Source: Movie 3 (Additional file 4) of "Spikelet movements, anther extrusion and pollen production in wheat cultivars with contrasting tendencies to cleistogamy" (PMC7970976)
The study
The authors compare flowering in two winter wheat cultivars, Piko (chasmogamous, open-flowering) and Dacanto (cleistogamous, closed-flowering), using field counts of anthers and pollen, microscopy of spikelets, time-lapse films and surface measurements of lemmas (the bract enclosing each floret).

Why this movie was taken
It is an example of the raw records for non-invasive 3-D image correlation of a lemma around flowering. The spikelet was held in floristic sponge and sprayed with activated carbon particles (dark specks) to give a trackable pattern. Left and right panels are simultaneous views of the same specimen from two cameras on one stereomicroscope. The coloured patch is a software overlay on the analysed surface; the colour bar is labelled total displacement in mm, not a fluorescent signal. Bar numbers are absent in the first frame and printed in the last, so the colour range may not be fixed. Depth of field limits the period measured. Cultivar, frame interval and spatial scale are not stated.

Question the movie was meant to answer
Does the lemma surface change position or shape during flowering, and if so where and how?

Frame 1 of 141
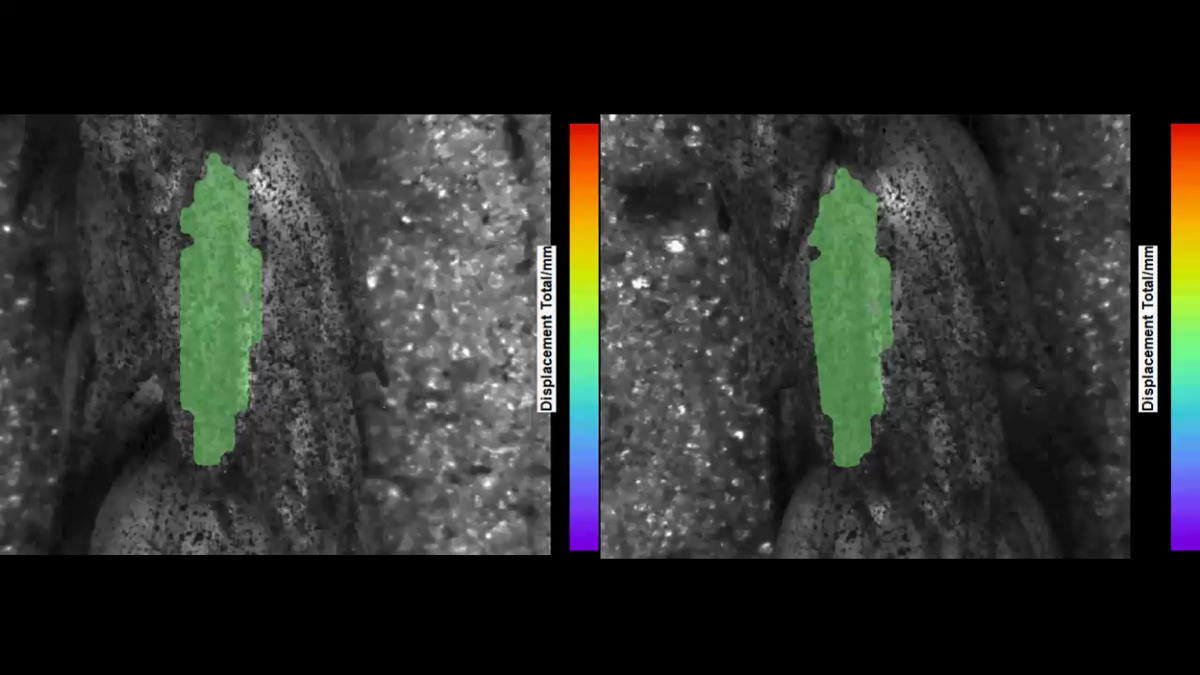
A wheat floret is shut between two bracts, the outer lemma analysed here and the palea facing it, with the ovary, three stamens and two small lodicules inside. In open-flowering grasses, the lodicules at the lemma base take up water and swell at anthesis, levering the lemma outward while the filaments elongate rapidly and lift the anthers out. The lodicules later collapse and the floret closes. In cleistogamous florets the gap stays small or never forms, either because the lodicules push weakly or because the lemma resists. A stiff lemma hinging at its base should move progressively farther toward its tip, whereas a bending or bulging lemma should also change curvature. The carbon specks stuck to the epidermis let the two views separate these possibilities.

The floret appears closed for now: the bracts overlap tightly, and no anther or filament is recognisable between them. The measured strip runs along much of the visible lemma, above a rounded, speckled bract that probably belongs to a neighbouring floret or is a glume. Its uniform overlay fits a reference state with no displacement yet, so it says nothing about lodicule swelling, which is hidden. Nor can the cultivar be inferred from this closed posture.

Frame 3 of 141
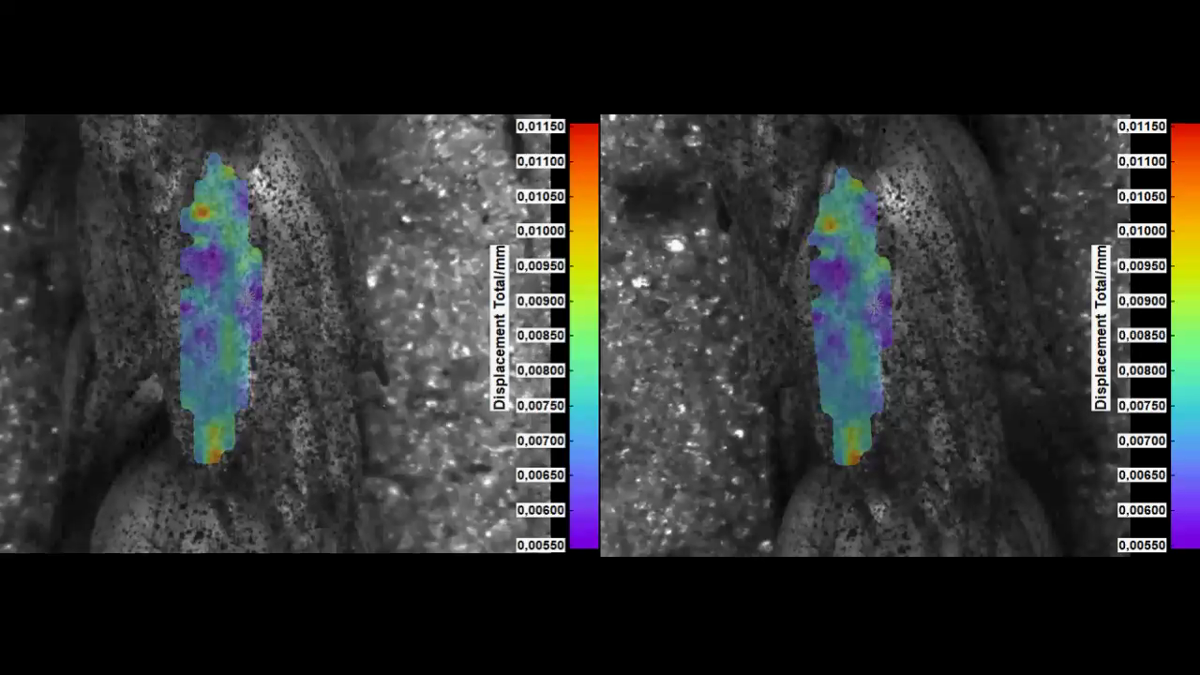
The lemma has barely moved, and the floret stays closed with no anther showing. The analysis now reports about 0.006 to 0.011 mm of displacement, mostly near 0.007 to 0.008 mm. Even the least displaced patches are above zero, so the strip appears to have shifted mostly as one piece, by roughly the width of a small plant cell or less.

The pattern does not look like a hinge opening. Displacement does not rise steadily from lemma base to tip: the high spots are isolated, one at the lower end and one near the upper end, with the lowest values between them and along one margin. Because the colour range is so narrow, these patches probably include tracking noise and should not be read as local bulging.

A slight settling of the cut spikelet in its sponge, or a small change in tissue water content, would explain this as well as the first push from swelling lodicules. Lodicule action would become more convincing if the displacement kept growing and formed a consistent gradient.

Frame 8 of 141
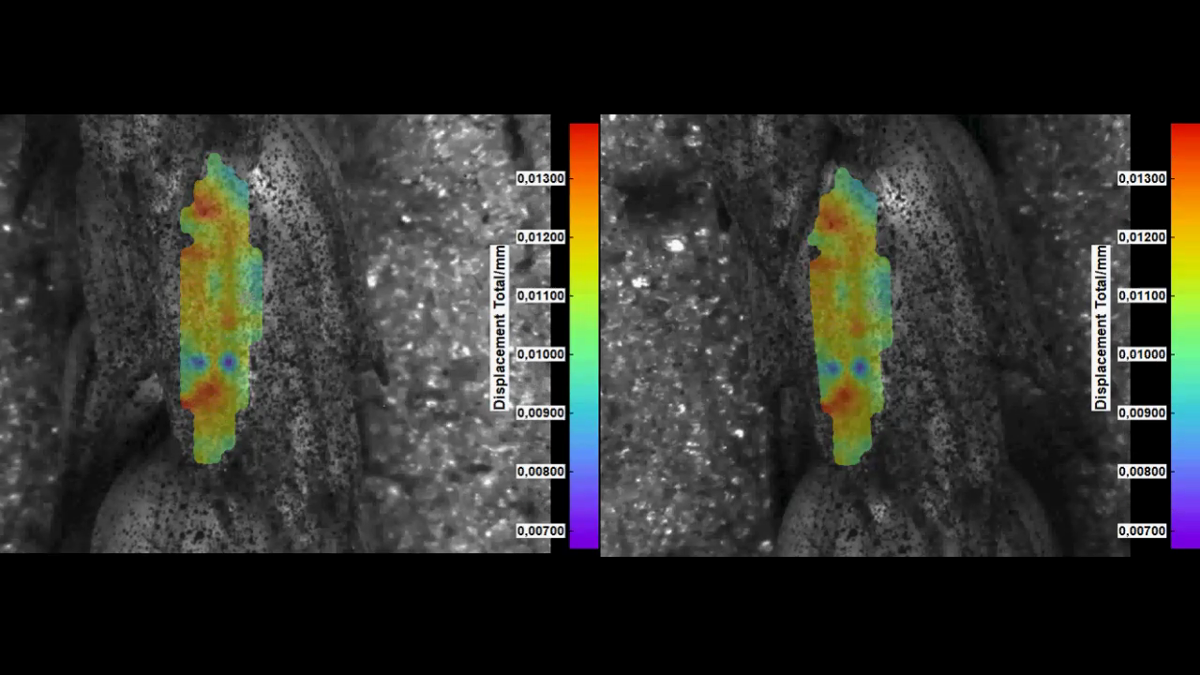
The lemma is still not opening in any sustained way, and the floret remains shut with no anther showing. Its displacement first falls from about 0.008 mm to about 0.005 mm, then rises to about 0.011 to 0.012 mm. Because the colour range is reset each time, the warmer look overstates this gain of a few micrometres.

During the dip, the upper part of the lemma had moved about 1 µm farther than the lower part. The lemma tapers at its lower end, so that end is probably the tip, and a lemma tilting on a basal hinge should instead move most there. The weak gradient therefore runs the wrong way for opening, and it has now gone: the lower end has moved about as far as much of the upper part. Steady pressure from swelling lodicules should not reverse and then lose its gradient, so slight shifting of the whole spikelet in its sponge, plus measurement noise, is more likely.

One margin has lagged by a micrometre or two throughout, which could reflect a slight roll of the lemma about its long axis or poorer tracking at that edge. The paired low spots in the lower third are new and probably noise.

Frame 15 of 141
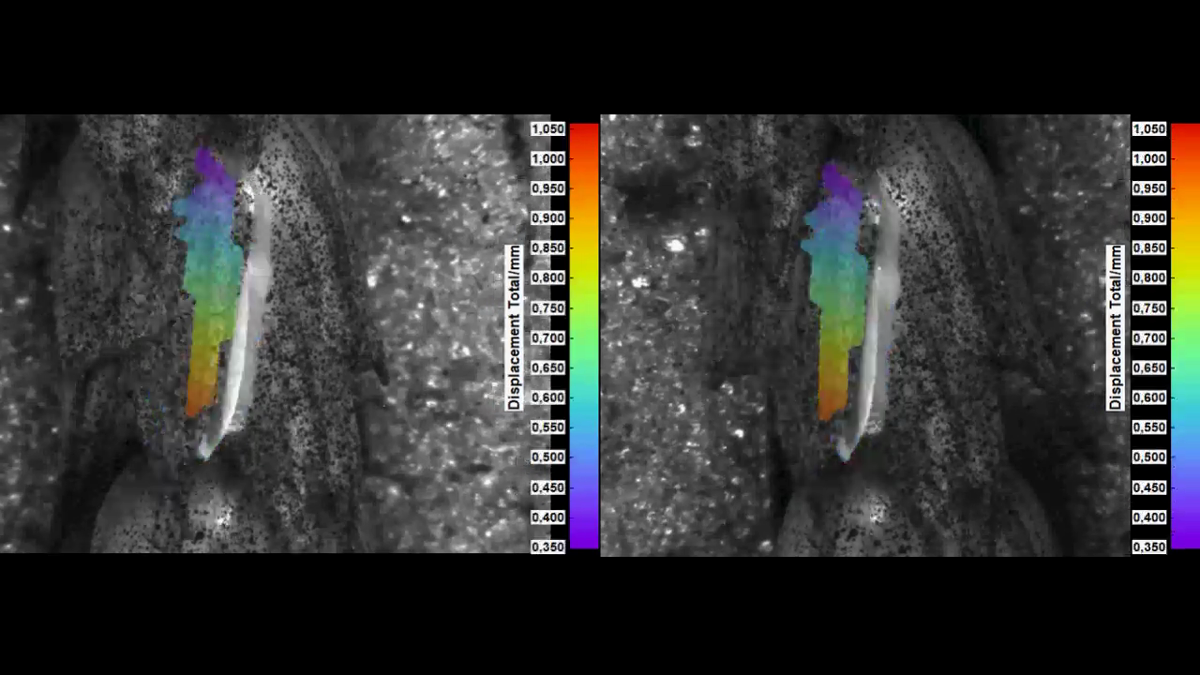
The floret has opened: its lemma swings away from the bract across the gap, exposing a long, pale, unspeckled organ that had been shielded from the carbon spray. It is probably the palea, though an anther cannot yet be ruled out.

The lemma stayed near 0.01 mm of displacement until just before the change, then reached about 0.35 to 1.0 mm in one recorded step. The bract across the gap and the sponge stay put, so the whole spikelet did not shift. A shorter bract overlapping the lemma's outer flank, probably a glume, does move: it swings outward with the lemma, farthest near its own tip, as if the opening floret were pushing it aside. Swelling lodicules probably built up force until overlapping lemma and palea margins slipped free, although a recording gap or disturbance could also make the change look abrupt.

Displacement rises smoothly from the strip's upper end to its lower end, as expected for a fairly stiff lemma tilting about a basal hinge beyond the upper end, with its tapered tip moving most. Some bending remains possible, and the strip's lost lower end is a tracking loss.

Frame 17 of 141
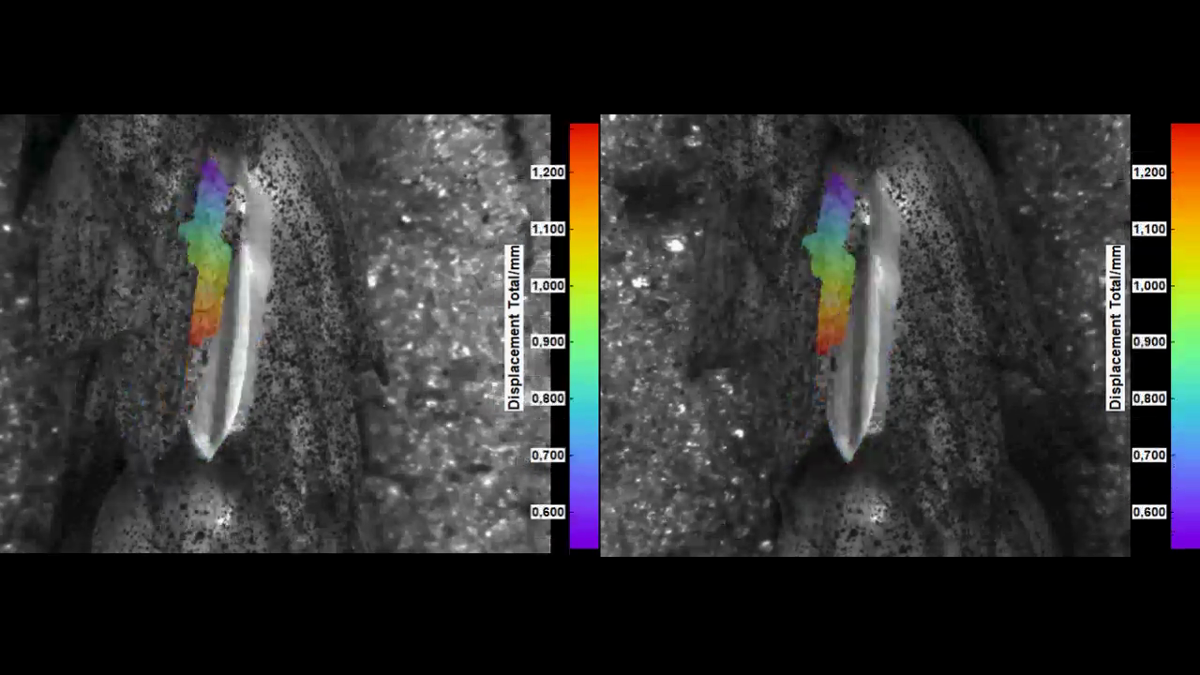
The floret keeps opening, and the motion is still progressive rather than a single jolt. The lemma's displacement at the upper end of the strip rises from about 0.35 to 0.55 mm, and the much shorter tracked strip now reaches about 1.25 mm at its lower end. The bract across the gap stays put, so this is still lemma movement, probably driven by continued lodicule swelling, which remains hidden.

Displacement along the lemma has steepened roughly in proportion to its overall rise, as expected for further tilting about much the same pivot. Only the surviving strip supports this; the lost lower part has probably turned out of view or focus.

The wider gap reveals a pale, longitudinally ridged organ tapering at its lower end. Its folds favour the palea, though an anther is not excluded. That taper and the larger lemma displacement at the same end both suggest that the floret's tip lies there and its base, where lodicules push, beyond the upper end.

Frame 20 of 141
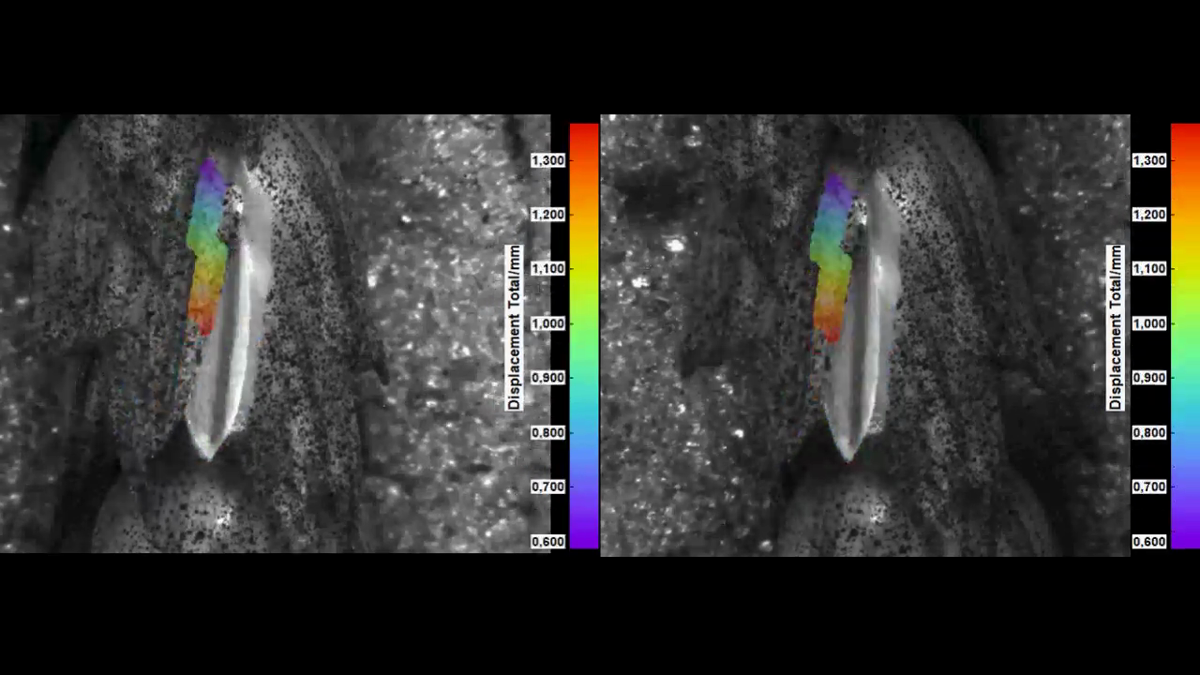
The lemma is still being pushed outward, but the opening has slowed. In the one new record here, the upper end of the strip goes from about 0.54 to 0.59 mm, against roughly 0.2 mm in the previous interval. A fast release followed by smaller increments would suit stored force being spent as the bract margins slip free, with lodicule swelling, still hidden, then probably working against the lemma's stiffness. Without a stated recording interval, the slowing is only per recorded step.

The lemma still moves mainly as a stiff plate. Its lower tracked end now reads about 1.36 mm, although tracking has been lost from the bottom of the strip, and displacement has grown by roughly a tenth at both ends, as tilting about the same pivot predicts. The opposite bract stays still, while slightly more of the pale, ridged organ, probably palea, is uncovered. No filament or extruded anther is recognisable.

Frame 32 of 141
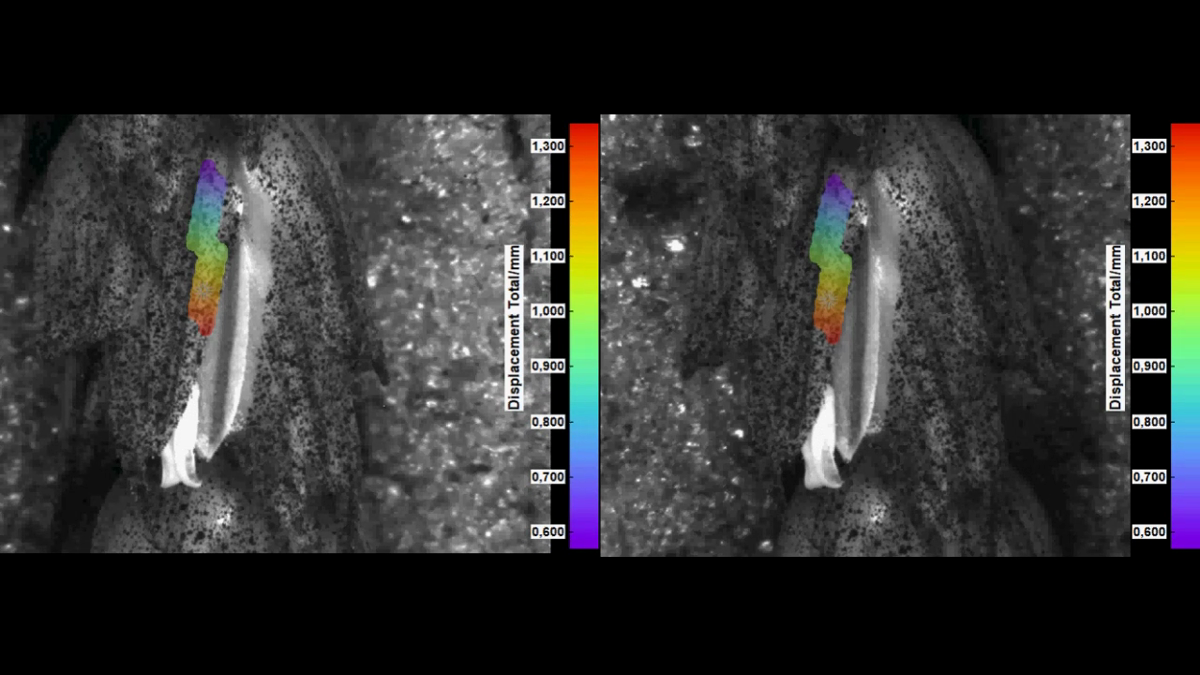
The floret has begun extruding an anther. Just after the lemma reaches its widest opening, a bright, carbon-free, two-lobed organ appears between lemma and palea at the floret's tip, then slides steadily farther out, forked end first. The fork matches the free ends of an anther's paired pollen sacs. Rapid filament elongation, probably by cell expansion with water uptake, would push it out this way, although the filament itself is hidden. One lobe shows a shaded hollow behind a thin bright rim. In wheat, anthers begin to dehisce from the top while filaments elongate (PMC5853862), so this could be a sac splitting, but a natural groove would look similar and no pollen release can be seen.

The lemma's largest displacement rose to about 1.39 mm, held there as the anther appeared, then fell steadily to 1.34 mm, while the upper end fell from about 0.60 to 0.57 mm. This suggests slight closing about the same pivot, perhaps as lodicule pressure eases or the lemma settles elastically, rather than lemma movement forcing the anther out.

The ridged organ stays in place as the anther slides past, so it is almost certainly the palea, with the anther leaving past its pointed tip.

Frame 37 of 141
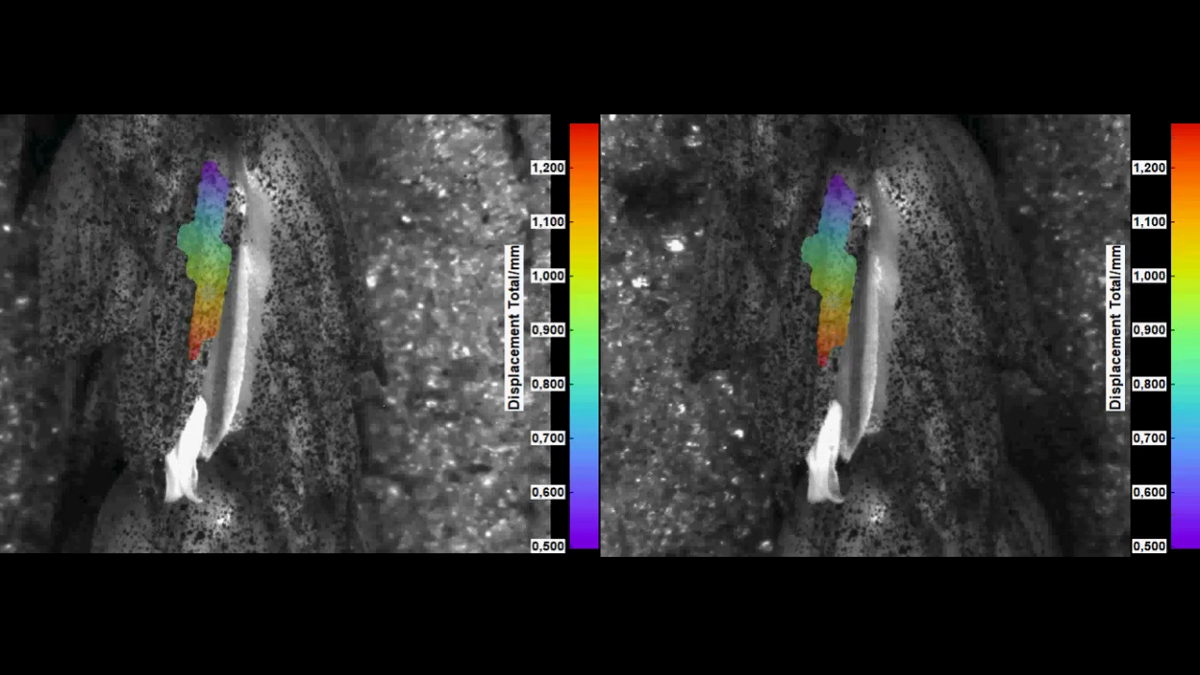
The floret is now closing while its anther is still being pushed out, so the two movements run in opposite directions. The lemma's return has gone beyond the slight settling of the last note: displacement at the strip's upper end falls steadily from about 0.57 to 0.50 mm. The lower maximum falls from about 1.34 to 1.28 mm, even though tracking now reaches farther down. At the old lower limit the loss is larger, to about 1.2 mm. Both ends have therefore lost roughly a tenth, as expected for a stiff lemma tilting back about the same pivot, probably because hidden lodicules are losing turgor and the lemma recoils elastically. The shorter bract on the lemma's outer flank swings back too, so it probably recoils as the lemma stops pushing on it.

The anther slides farther past the stationary palea and drifts slightly toward it, perhaps nudged by the returning lemma. Its continued advance as the gap narrows supports filament elongation as a separate motor, though the filament remains hidden and no pollen release is visible.

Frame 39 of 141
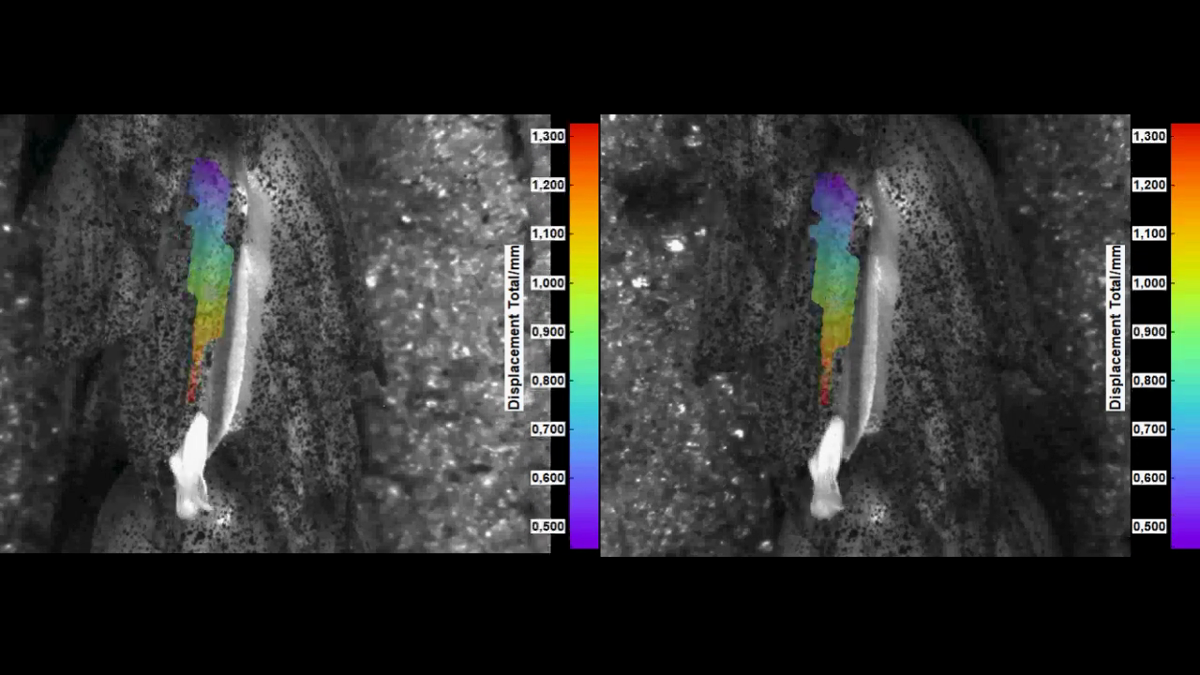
The lemma is still swinging back toward the palea as the anther moves farther out. Displacement at the strip's upper end falls from about 0.50 to 0.46 mm, and at the previous lower limit from about 1.28 to roughly 1.2 mm. The new maximum, about 1.32 mm, is not reopening: the returning lemma can be tracked farther toward its tip, where displacement is greatest. The along-lemma gradient weakens by about a tenth, much like the upper end, which again fits a stiff plate tilting about the same pivot as lodicule support probably wanes.

The anther's upper end now advances along with its free end, with little change in exposed length, so it is being carried outward as a whole, presumably by its hidden filament. It also swings more upright and its fork looks narrower, probably because it is turning as it slides between lemma and palea. No pollen release is recognisable.

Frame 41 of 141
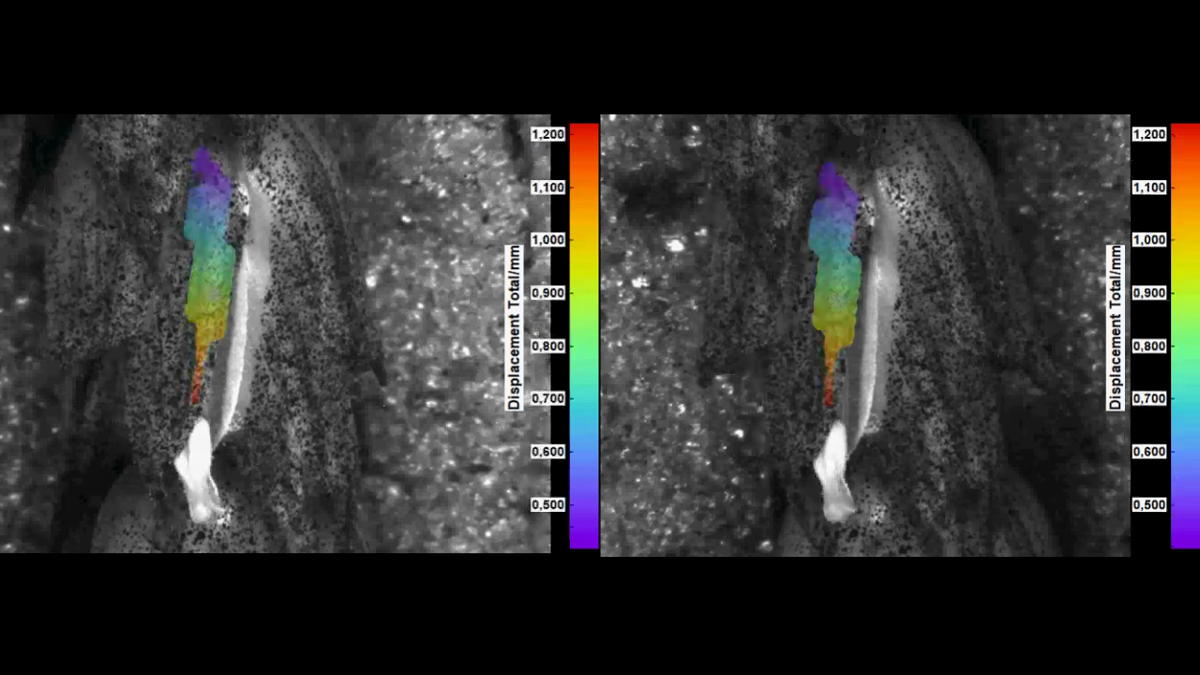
The floret continues to close in another small step, with the lemma tilting back toward the palea. The strip now ends at about the same place toward the tip as before, so the maxima compare more fairly: displacement there falls from about 1.32 to 1.22 mm. The hinge-side end falls from about 0.46 to 0.42 mm, partly because tracking reaches slightly nearer the pivot. Both ends lose a little under a tenth, which again fits a stiff plate turning about the same hinge, probably as lodicule turgor wanes.

The anther advances only slightly, with its exposed length almost unchanged, while its free end swings toward the palea much more than its upper end. It is therefore pivoting, and now leans the opposite way. The returning lemma may be pushing it, or the hidden, elongating filament may be turning it; this step cannot separate the two. No pollen release is recognisable.

